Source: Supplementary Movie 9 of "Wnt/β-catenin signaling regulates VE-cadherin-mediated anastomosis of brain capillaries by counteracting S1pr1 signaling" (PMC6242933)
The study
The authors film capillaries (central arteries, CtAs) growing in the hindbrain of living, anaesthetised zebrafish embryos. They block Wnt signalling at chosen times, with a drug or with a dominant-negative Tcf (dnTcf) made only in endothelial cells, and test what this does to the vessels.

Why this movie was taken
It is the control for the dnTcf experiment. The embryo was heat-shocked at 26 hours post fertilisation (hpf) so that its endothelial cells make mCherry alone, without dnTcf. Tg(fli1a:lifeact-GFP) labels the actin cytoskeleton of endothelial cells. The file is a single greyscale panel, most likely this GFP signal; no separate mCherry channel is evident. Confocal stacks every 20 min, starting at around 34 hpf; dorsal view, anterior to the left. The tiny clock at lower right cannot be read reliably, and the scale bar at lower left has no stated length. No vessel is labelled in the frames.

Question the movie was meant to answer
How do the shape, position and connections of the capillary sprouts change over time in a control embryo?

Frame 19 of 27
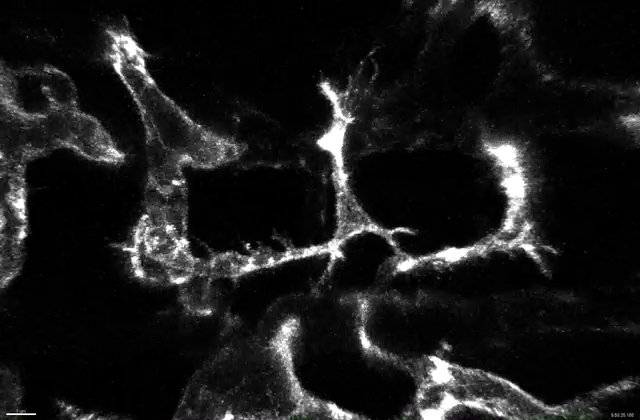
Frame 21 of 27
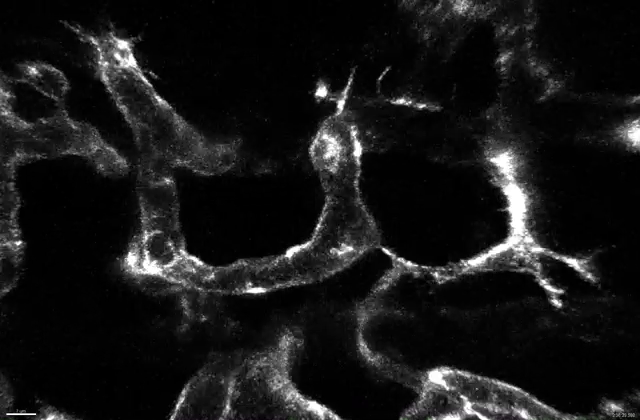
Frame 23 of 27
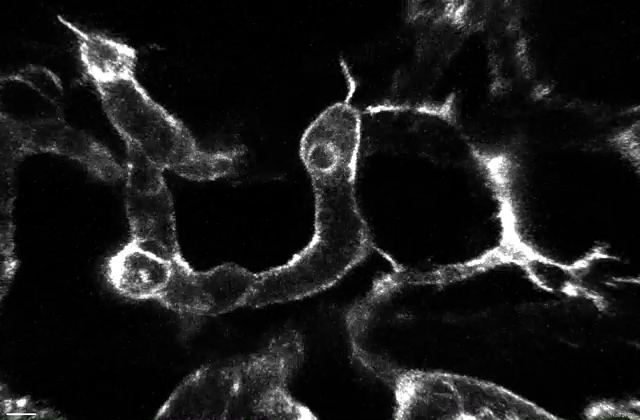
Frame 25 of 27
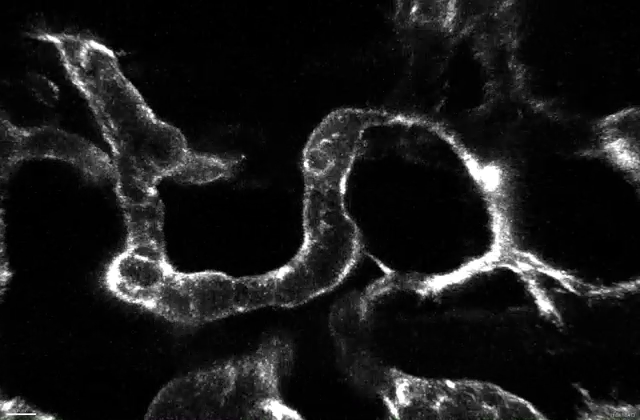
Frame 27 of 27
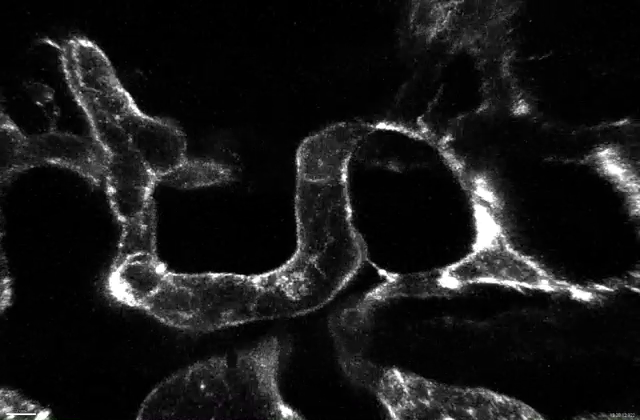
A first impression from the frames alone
The oldest link is the one that stays closed: a bowed bridge becomes a short straight neck when its neighbour inflates, and never opens. Seen: the bridge forms by frame 11 and is a bowed cord through frame 20. In frame 21, when the adjacent segment becomes wide and dim-cored, the bridge is a short, straight, fine strand leaving a pointed corner of the wide wall. By frames 26-27 both sides look open, yet the bridge stays thin. Links made later (to the column, across the midline) opened within about 2-2.5 h. Inference: age does not decide which link opens. Junction arrangement, lack of a pressure difference across a shunt, or tension may block it. It could be a pre-pruning state.

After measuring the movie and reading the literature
An early vessel link stays a closed thread
In one zebrafish embryo, the first thread joining two new brain capillaries still looked like a closed strand about one micrometre wide some five hours later, although one link made after it had already widened into a tube.

The tests that would settle the claim cannot be run here: there is no luminal or junction label, no dye, no depth stack, and the movie ends with the link still in place. What follows concerns one link in one embryo.

Two sprouts are joined by frame 11. The cord bows in frames 16-20. At frame 21 the neighbouring stretch, leading to the anterior column, becomes wide with a dim core, and the link is a short straight thread leaving a corner of that wall. It persists to frame 27, about 5.3 h after contact. The first reader saw this correctly.

Path length falls from 54-56 px (frames 16-18) to 19 px at frame 21, then rises to 27-37 px. Path/chord falls from 1.15-1.18 to 1.00-1.03 and width from 8.5-11 to 3.4-4.6 px, about 1 um by my scaling from Fig. 2f. Its profiles are single-peaked, while the column link shows two walls, clearest in frames 21-24. But the thread is as thin as a filopodium-like process, so a finer lumen is not excluded.

Two corrections follow. First, local alignment puts the thread on the distal half of the old bow: the proximal half was taken into the wide vessel or pulled in. Second, the posterior vessel is clearly wide only in frames 26-27, though weak double peaks appear at frame 21. Clear openness on both sides therefore lasts about 20-40 min, at most about 2 h, too short to say that the link resists opening.

The full pattern appears in 0 of 5 other movies opened. Pinched necks between open-looking vessels appear in one, the VE-cadherin heterozygote, at two sites, one of them not steadily closed. In the DMSO control a link stays a cord for about 4.5 h and then opens, which speaks against permanent closure.

The paper prints the thread in Fig. 2f without comment. It reports mean contact-to-lumen time and counts unopened events at the last time point. Thin single-cell bridges are known from pruning, in segments that had been open first, and low-flow loops are pruned in zebrafish midbrain.

Seen: a first-made link still thread-like when one later link, the only one measured, had opened. So contact order did not match opening order in this single comparison. Untested: junctions, pressure, tension, and whether the thread later opens or is lost. Ordinary variation in opening time explains it best.

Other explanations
1. Early pruning. For: thin, straight, single-peaked; an internal strut and a link to the anterior U disappear in Movie 11; published pruning passes through one bridging cell. Against: no detachment by f27 and no steady thinning over f21-27. About 0.25. Needs a longer movie; not available.
2. Residual filopodium-like strand or cell extension, the bridge proper having been absorbed or retracted. For: same width as one filopodium-like process. Against: lies on the distal half of the old cord. About 0.1. Needs a junction or membrane label; not available.
3. Projection effect or lumen below resolution. For: single panel, probably a projection; width near the finest structures. Against: the strand keeps both attachments across 7 frames of drift. About 0.05. Needs full-depth stacks; not available.

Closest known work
Nearest opened: PMC4401649 (passages), pruning in the zebrafish subintestinal vein. Same: a thin, unopened single-cell bridge between two open vessels, with unstable lumens in both fusion and pruning. Differs: those segments were lumenised first, another vessel bed, junction labels. What is left as new is only one example, in a hindbrain capillary, of a link that thinned with no lumen seen beforehand.
PMC4401640 (passages): regression as anastomosis in reverse, stenosis then retraction, low-flow segments. Starts from formed vessels.
PMC3419171 (passages): zebrafish midbrain loop segments with low, variable flow are pruned; those were lumenised at the first time point.
PMC3795766 (abstract only): eye vessel pruning, multicellular to unicellular tube, then detachment.
PMC8977097 (abstract only): reduced flow impairs formation and lumenisation of the trunk DLAV.
PMC3074447 (hindbrain network assembly), a likely precedent, could not be opened.

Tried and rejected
Repeated frames, drift and saturation do not explain the strand, though saturation inflates early widths. A new object appearing at f21: made unlikely by local alignment. 'Both sides open yet it stays closed': weakened, because clear posterior opening is seen only in f26-27, with earlier profiles ambiguous. 'Later links open in 2-2.5 h': measured for one of three later links (column); the midline link looks wide by eye but was not measured; the top arc, made about f23-24, is still a cord at f27 but is too young to count. My first count of 2 of 5 repeats was too generous and is now 0 of 5 for the full pattern. The Movie 11 frame interval was cut off in the text returned, so I no longer give hours for it. The Fujita paper was unavailable, and a last zoom of Movie 11 was refused because calls ran out.

